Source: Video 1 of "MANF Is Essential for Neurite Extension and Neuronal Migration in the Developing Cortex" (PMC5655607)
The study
The authors ask what MANF (mesencephalic astrocyte-derived neurotrophic factor, a protein resident in the endoplasmic reticulum) does in neural stem cells and in cortical development, by comparing wild-type mice and cells with MANF knockout ones.

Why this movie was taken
It is the wild-type film of a pair; the other film shows knockout cells. Neural stem cells from the telencephalon of E13.5 mouse embryos were grown as neurospheres, dissociated, plated on laminin/poly-L-ornithine and kept one day in growth medium, then switched to differentiation medium without the mitogens EGF and FGF-2. The text cites the films for days in vitro 1 to 4. Videos were taken with a Cell-IQ system. The image is a single greyscale transmitted-light panel that looks like phase contrast, with no fluorescent marker. No clock or scale bar is visible in the frames shown, and the frame interval is not given. The file number ends in 2, but the caption says Video 1, wild type.

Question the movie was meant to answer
How do the shape and arrangement of wild-type cells change over time in differentiation medium, if at all?

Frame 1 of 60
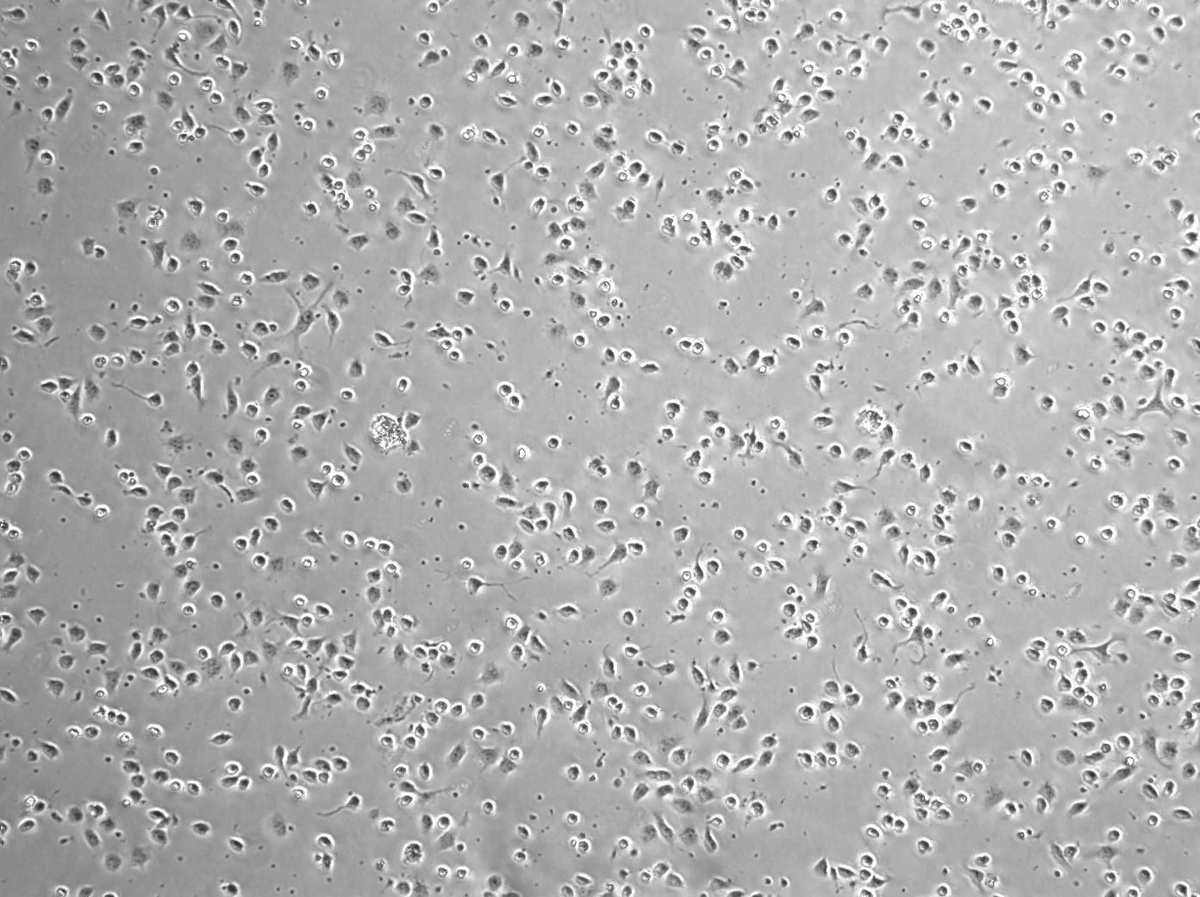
These are neural stem and progenitor cells from embryonic mouse telencephalon, now single cells on laminin after growing as neurospheres. EGF and FGF-2 normally keep such cells cycling and undifferentiated. In other neural stem cell cultures, withdrawing them lets cells leave the cycle and become neurons, astrocytes or oligodendrocytes, while integrins gripping laminin support spreading and actin and microtubules drive process growth. MANF sits in the endoplasmic reticulum, where it is linked to protein-folding homeostasis; these wild-type cells have it, so they set the baseline of shape and arrangement for the knockout film.

At this point the population is adhering but barely polarised. Most cells are small, separate or in twos and threes, either rounded with a bright phase halo, meaning still tall and weakly spread, or flattened into dark polygons and spindles that have gripped the substrate. A minority already carry one or two thin processes several cell bodies long, and a few are broadly branched, so the cells are not in step. Shape alone cannot assign their fate. Some bright round cells may be dividing or dying rather than poorly attached, and the two large granular clumps are probably undissociated sphere remnants or dead-cell aggregates. Few processes bridge neighbours, and no network exists yet.

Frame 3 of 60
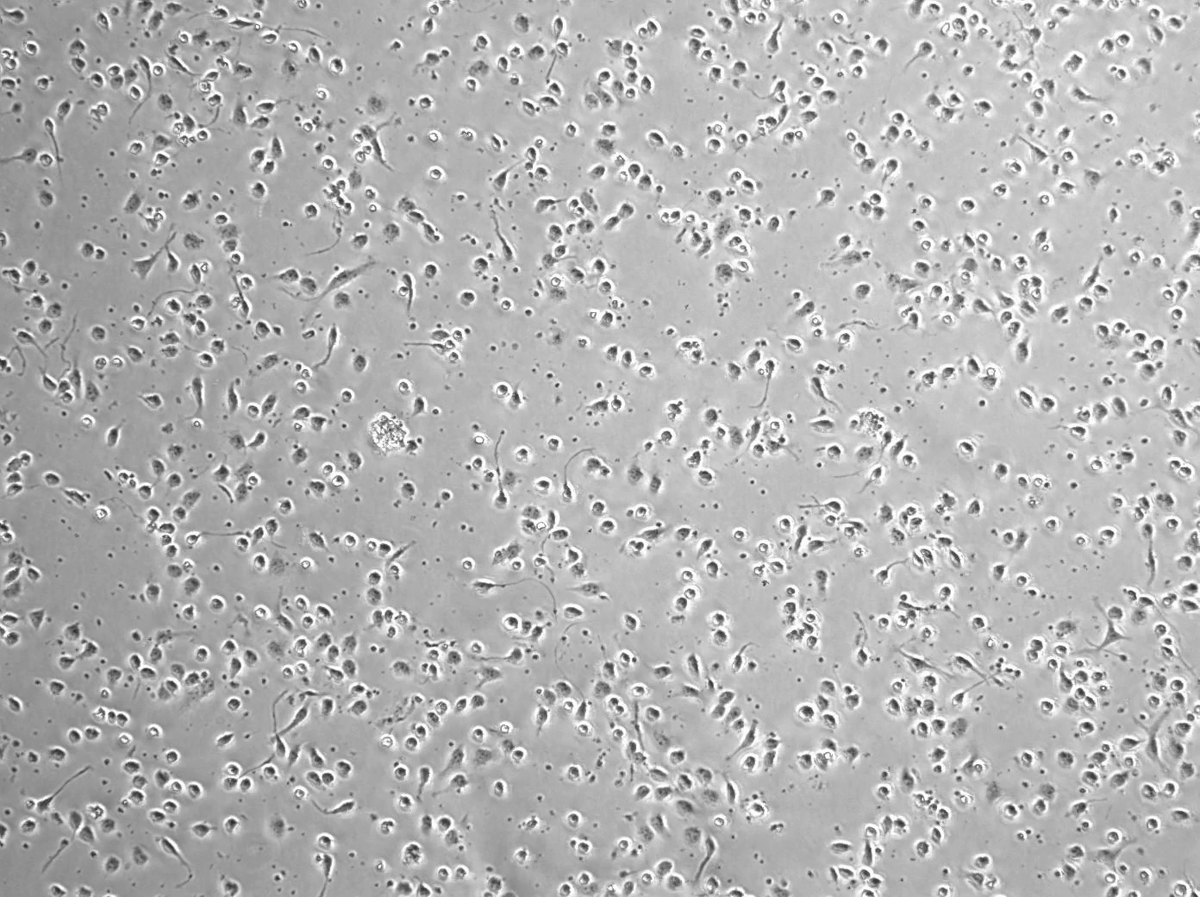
A minority of cells is polarising and exploring, while most of the population stays compact. More cells now carry one long, thin process from a teardrop or spindle body. One near the centre that already had a short process has stretched it into a curved strand many cell bodies long. Microtubules probably support these shafts, while actin-driven tips pull on laminin. The shapes resemble immature neurons or migrating progenitors, but without markers neither is established.

The processes are not yet fixed. The broadly branched cell left of centre has become a spindle, and a three-armed cell toward the opposite side has rearranged its arms, so cells are remodelling their shape rather than only adding branches. The compact majority has not rounded up or shrunk: the larger compact bodies are as numerous as at the start. Small dark particles nearly double, but they do so in the first step and then level off, which fits settling debris better than a spreading wave of death. A few processes touch or cross, but there is still no network.

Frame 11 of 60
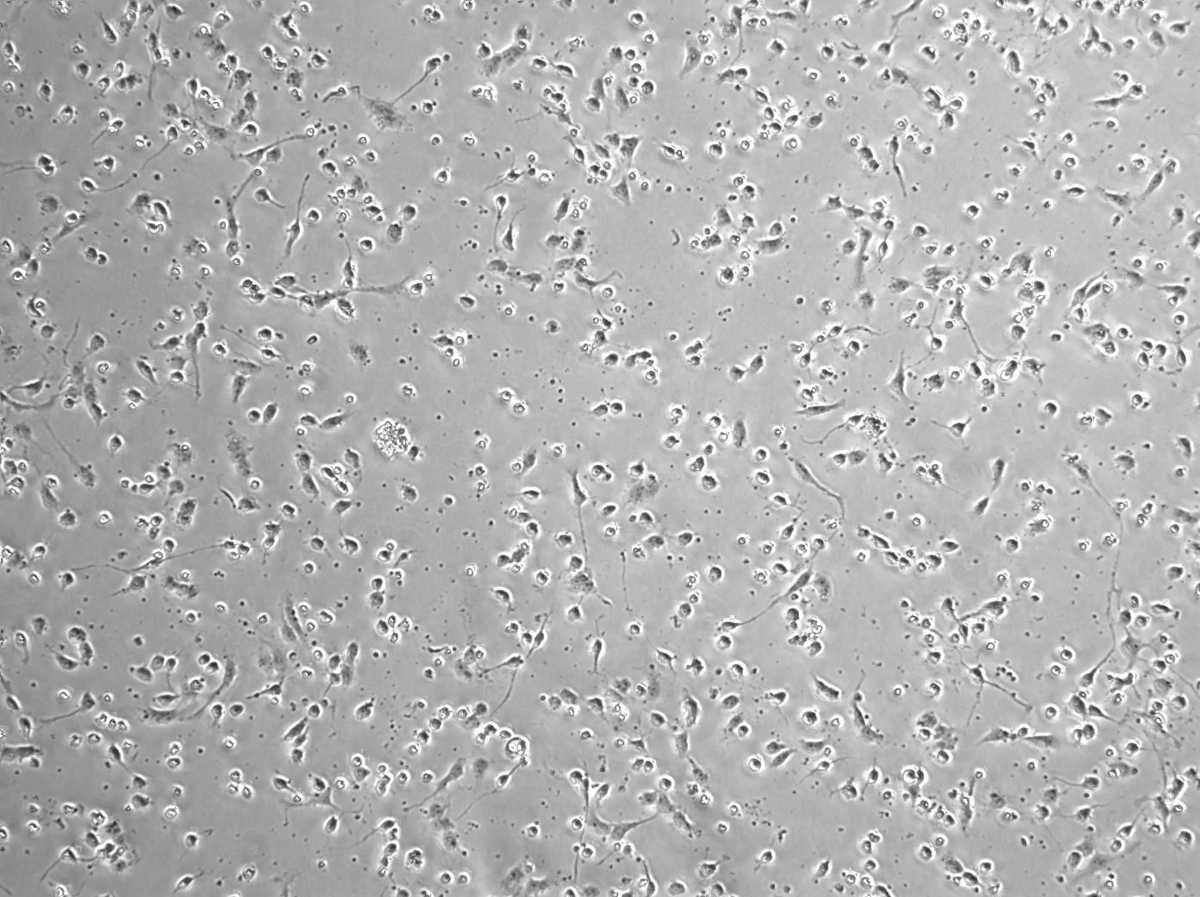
The culture is separating into a motile, elongating minority and a stationary, compact remainder. The elongated cells have become longer and broader, many now bipolar spindles or bodies trailing shafts many cell diameters long. They change position and outline from one time point to the next, so they are migrating as well as extending, probably by actin-driven protrusion and myosin-driven pulling of the body along laminin. By contrast, rows of round cells near the persistent granular clump stay almost where they were.

Many of these round cells now look smaller and more refractile, and particles remain plentiful, which strengthens the suspicion that some are dying without mitogens, although poor adhesion could look similar.

Several long processes now reach other cells, including one ending on a broad, flattened granular cell and another linking distant bodies toward the right edge. These contacts are local and probably still changing, since the spindles keep regrouping. Lineage remains unresolved: such spindles could be migrating progenitors, glial precursors or young neurons.

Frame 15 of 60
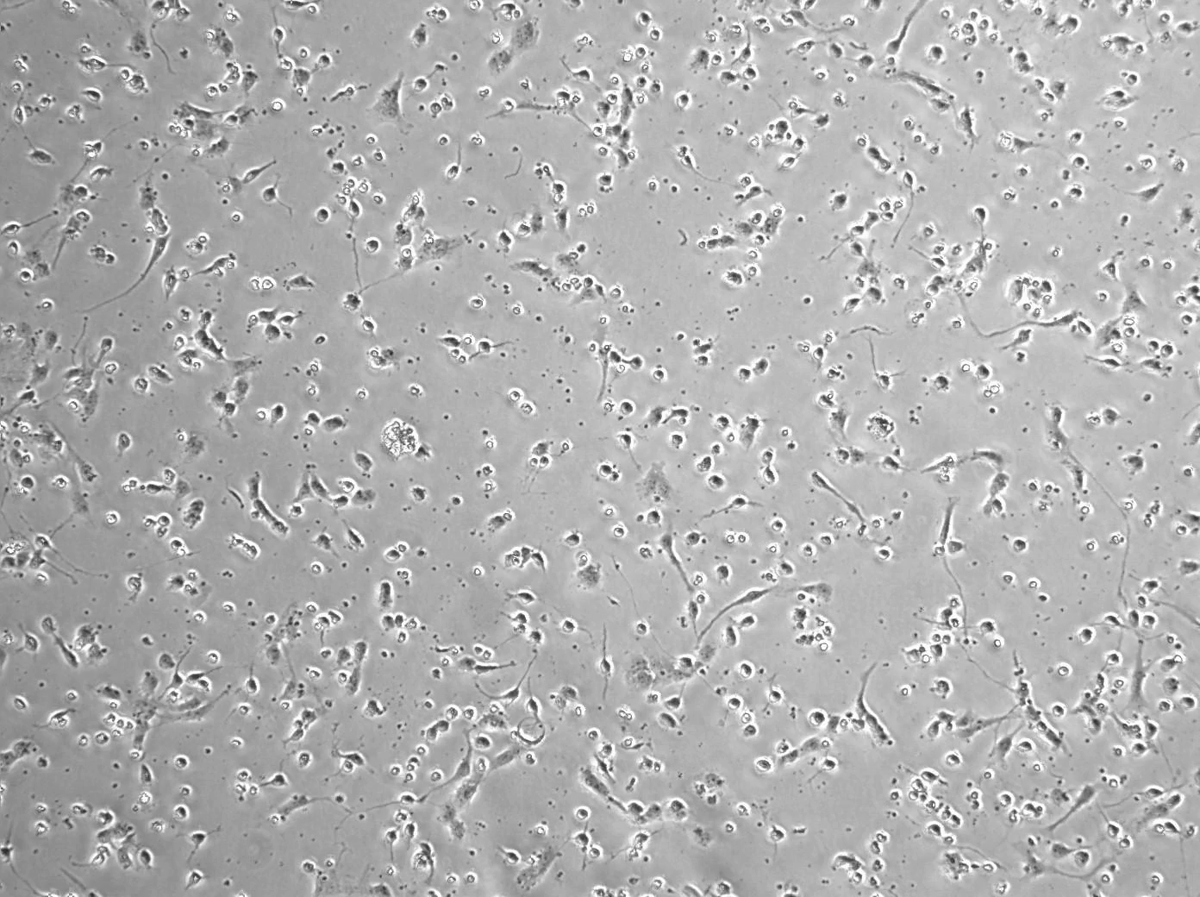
The elongated cells keep migrating and swapping partners, so most early contacts are temporary encounters rather than the start of a fixed network. To the upper left of the persistent granular clump, a row of cells strung along a shared elongated process holds for one time point, then breaks up and its members disperse. Farther left, a spindle cell draws out a long, tapering process that later curves, while nearby cells regroup. The processes that ended on broad, granular cells are no longer evident there, but the long link toward the right edge persists, so contact lifetimes differ.

This turnover probably reflects actin-driven protrusion and weak, reversible adhesion to neighbours, with microtubules supporting the longer shafts. Cells moving along one another's processes could also create brief chains. Many round cells barely move, as does the clump, consistent with arrested or dying cells, though a clear wave of death is not visible. Lineage remains open.

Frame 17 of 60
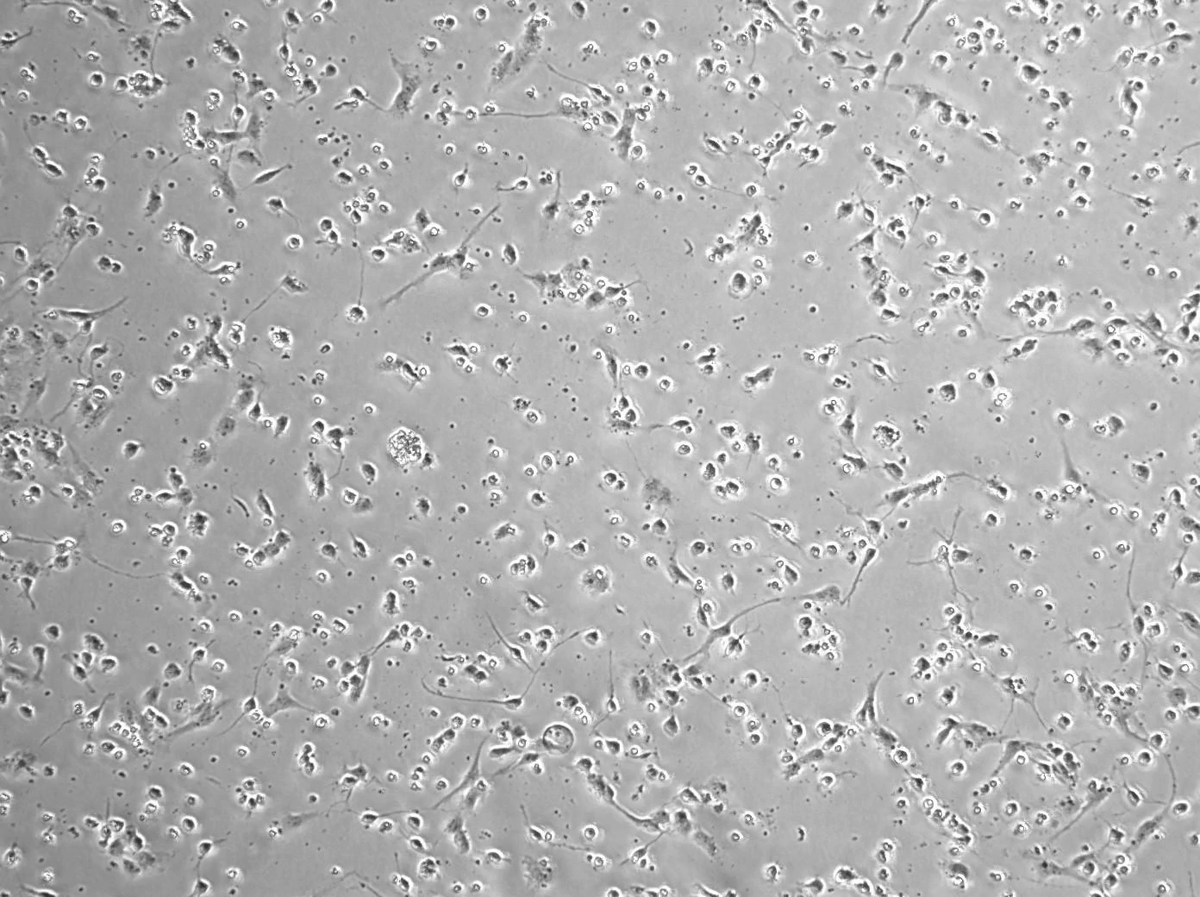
Individual cells keep reshaping quickly, and contacts form and dissolve in parallel, so wild-type cells are still exploring rather than wiring up. At the left edge, a cell group extends a thin process in one consistent direction until its tip reaches a small granular cell several bodies away. That steady advance looks like sustained outgrowth, probably microtubule assembly behind an actin-rich tip, though an elongated cell gliding forward could contribute.

Elsewhere, contacts differ in how long they hold. The long connection toward the right edge keeps its lower shaft in place, but its upper part is hard to follow at the end of the interval, beside a cell that has become broad-based with a short taper; it may be weakening or only very thin there. A chain of cells through the upper centre forms briefly, then separates into clusters. A broad granular cell nearby appears to have become a long bipolar spindle, so flattened and spindle shapes may be interchangeable states rather than fixed lineages. The long spindle near the lower centre does persist, and the compact round cells remain abundant.

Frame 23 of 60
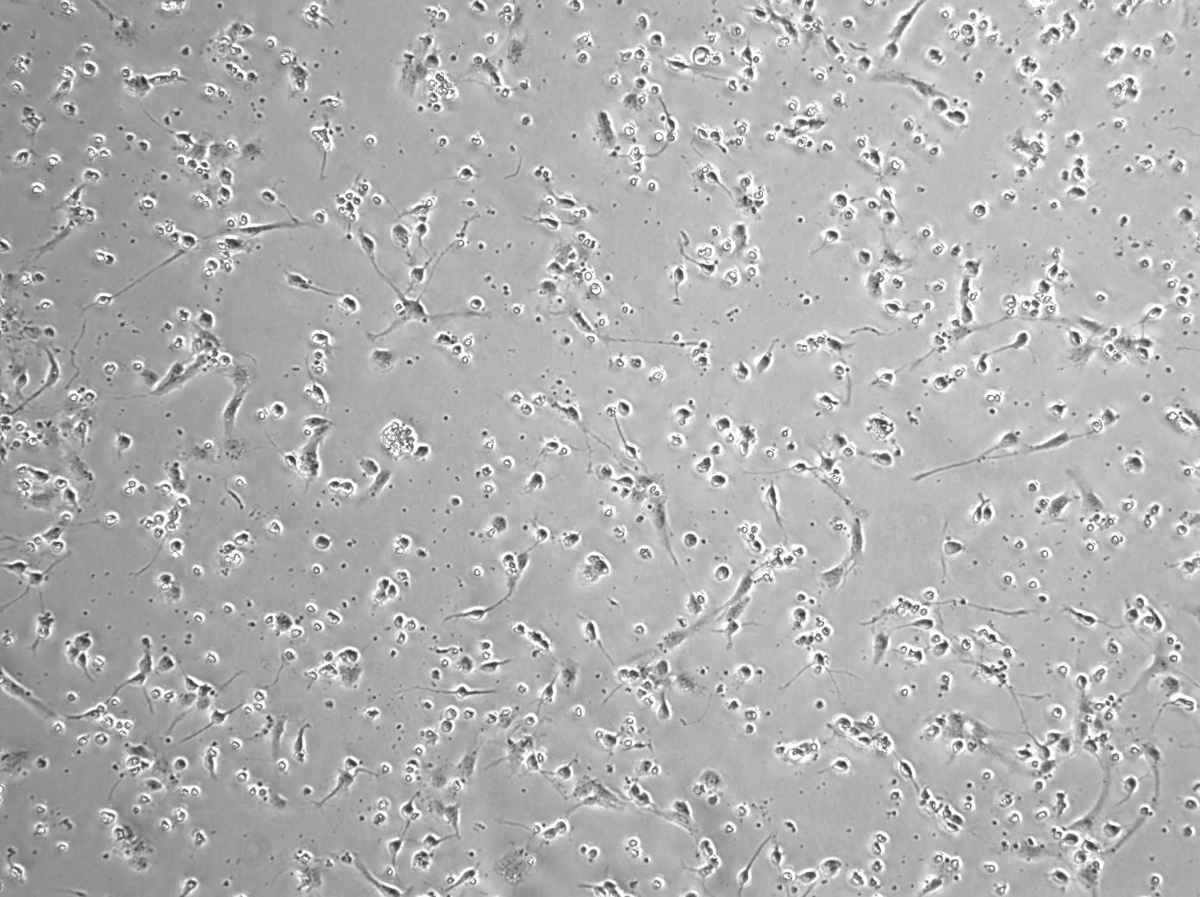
The wild-type cells remain mobile, but some elongated shapes now last across several time points, so polarity is outlasting individual contacts. Toward the right side, a short spindle stretches into a long bipolar cell and keeps its orientation. To the upper left of the persistent granular clump, a branched cell forms and keeps several long arms while their angles shift. Stable shafts probably reflect microtubule support, with actin still moving the tips.

The long link toward the right edge, by contrast, is continuous at frame 18, then lets go at its lower end; its free tip draws back by about two cell bodies per step and the process is gone by frame 21, as expected when adhesion fails and the cell retracts.

At the left edge, a cell body moves along the process that had reached the granular cell. It then appears compact and the bridge is gone, which favours a migrating cell over steady outgrowth, correcting my earlier emphasis. In developing cortex, a leading process can similarly guide movement of the nucleus and soma, but that does not make this cell a neuron.

Near the lower centre, more elongated cells now lie along the axis of the earlier long spindle. Round cells remain abundant, and no field-wide network has formed.

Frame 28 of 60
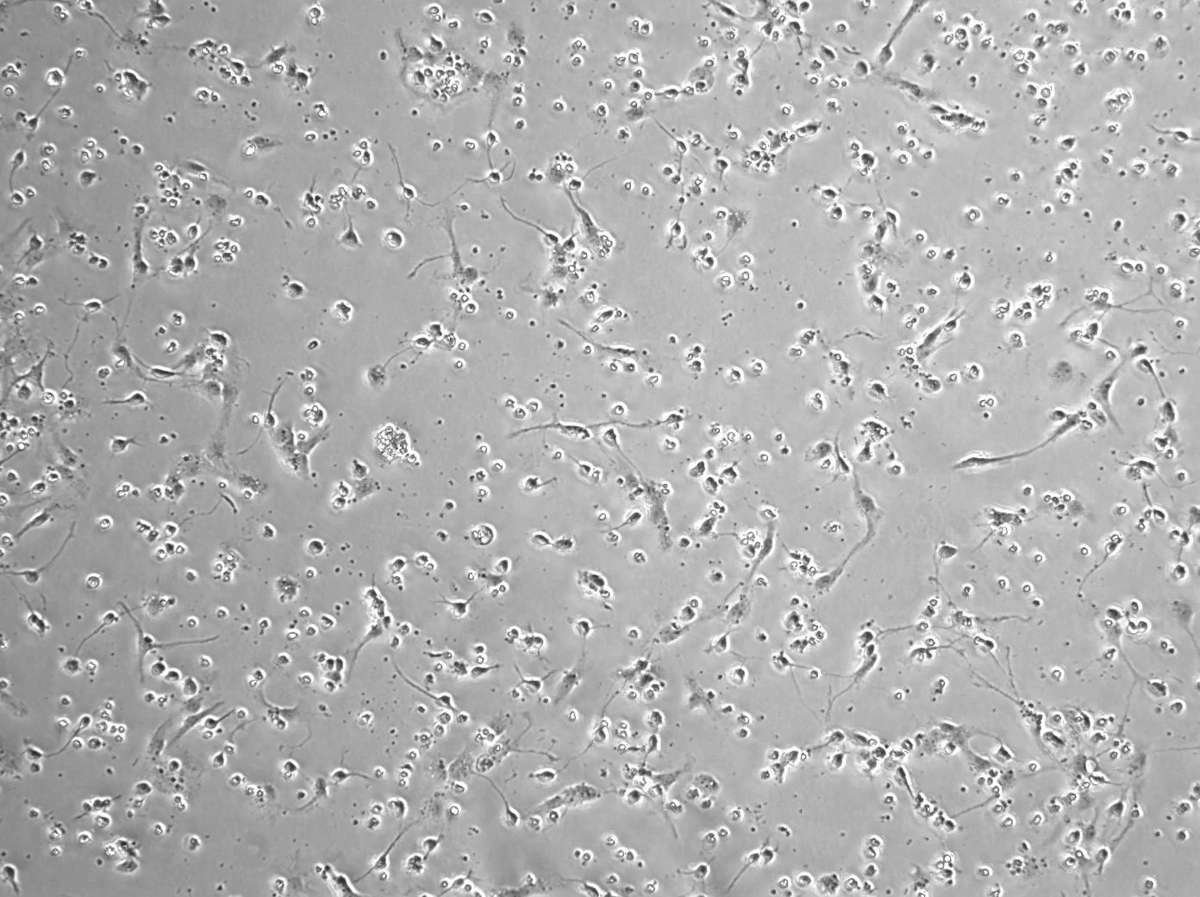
The wild-type cells are now showing two kinds of behaviour: some keep remodelling quickly, while others hold a polarised or flattened form. Near the lower left, a cell keeps one upright process throughout, then sends out a second arm sideways that lengthens over the last two time points. Its body barely moves, so this looks like true outgrowth, probably actin-driven protrusion stabilised by microtubules. A neighbour at the left edge likewise keeps a single long process while its soma stays nearly still.

Left of the granular clump, a broad, low-contrast cell keeps its elongated shape and spreads a foot at its lower end, consistent with firm laminin adhesion and perhaps a glial-like state, though no marker shows this. Cells beside its upper end line up into a curved arc. The long bipolar cell toward the right keeps its axis while cell bodies travel on it: a soma sits near the free tip for three time points, a body is then back near the far end, and the free tip finally draws in around a second thickened body. One soma sliding along a fixed shaft, or two cells trading places, would look alike.

The branched cell I described as keeping its arms has lost that arrangement, so its stability was brief. The lower-central spindles have separated but remain roughly aligned. Round cells persist, and there is still no field-wide network.

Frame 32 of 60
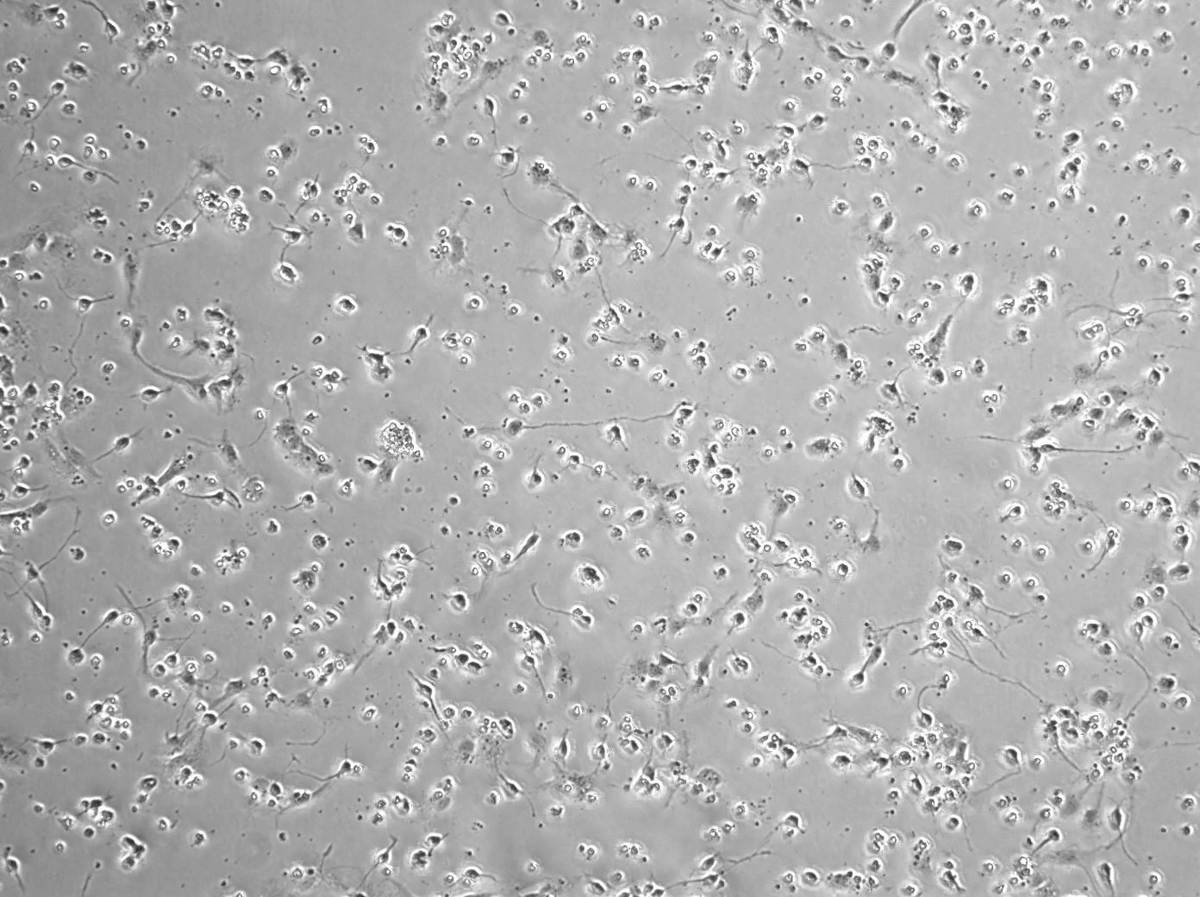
The wild-type cells are still trading one shape for another, and migration now explains several links better than stable wiring does. Above the left-hand arc of cells, a cell leaves a round-cell cluster trailing a long process. The process briefly looks forked, perhaps because a second cell follows, then the link is lost and compact cells remain nearby. This fits actomyosin pulling the body forward before the tail releases its grip.

The broad cell left of the granular clump thins to a strand and then loses its lower connection, so my reading of firm adhesion was too strong. The lower-left cell keeps its upright process, but the new side arm is no longer evident, making that outgrowth exploratory. The right-hand bipolar cell also shortens and can no longer be followed confidently.

Some structures do last: the arc persists, and near the centre a thin, straight process now spans many cell diameters for several time points, probably microtubule-supported and under tension. Round cells remain abundant.

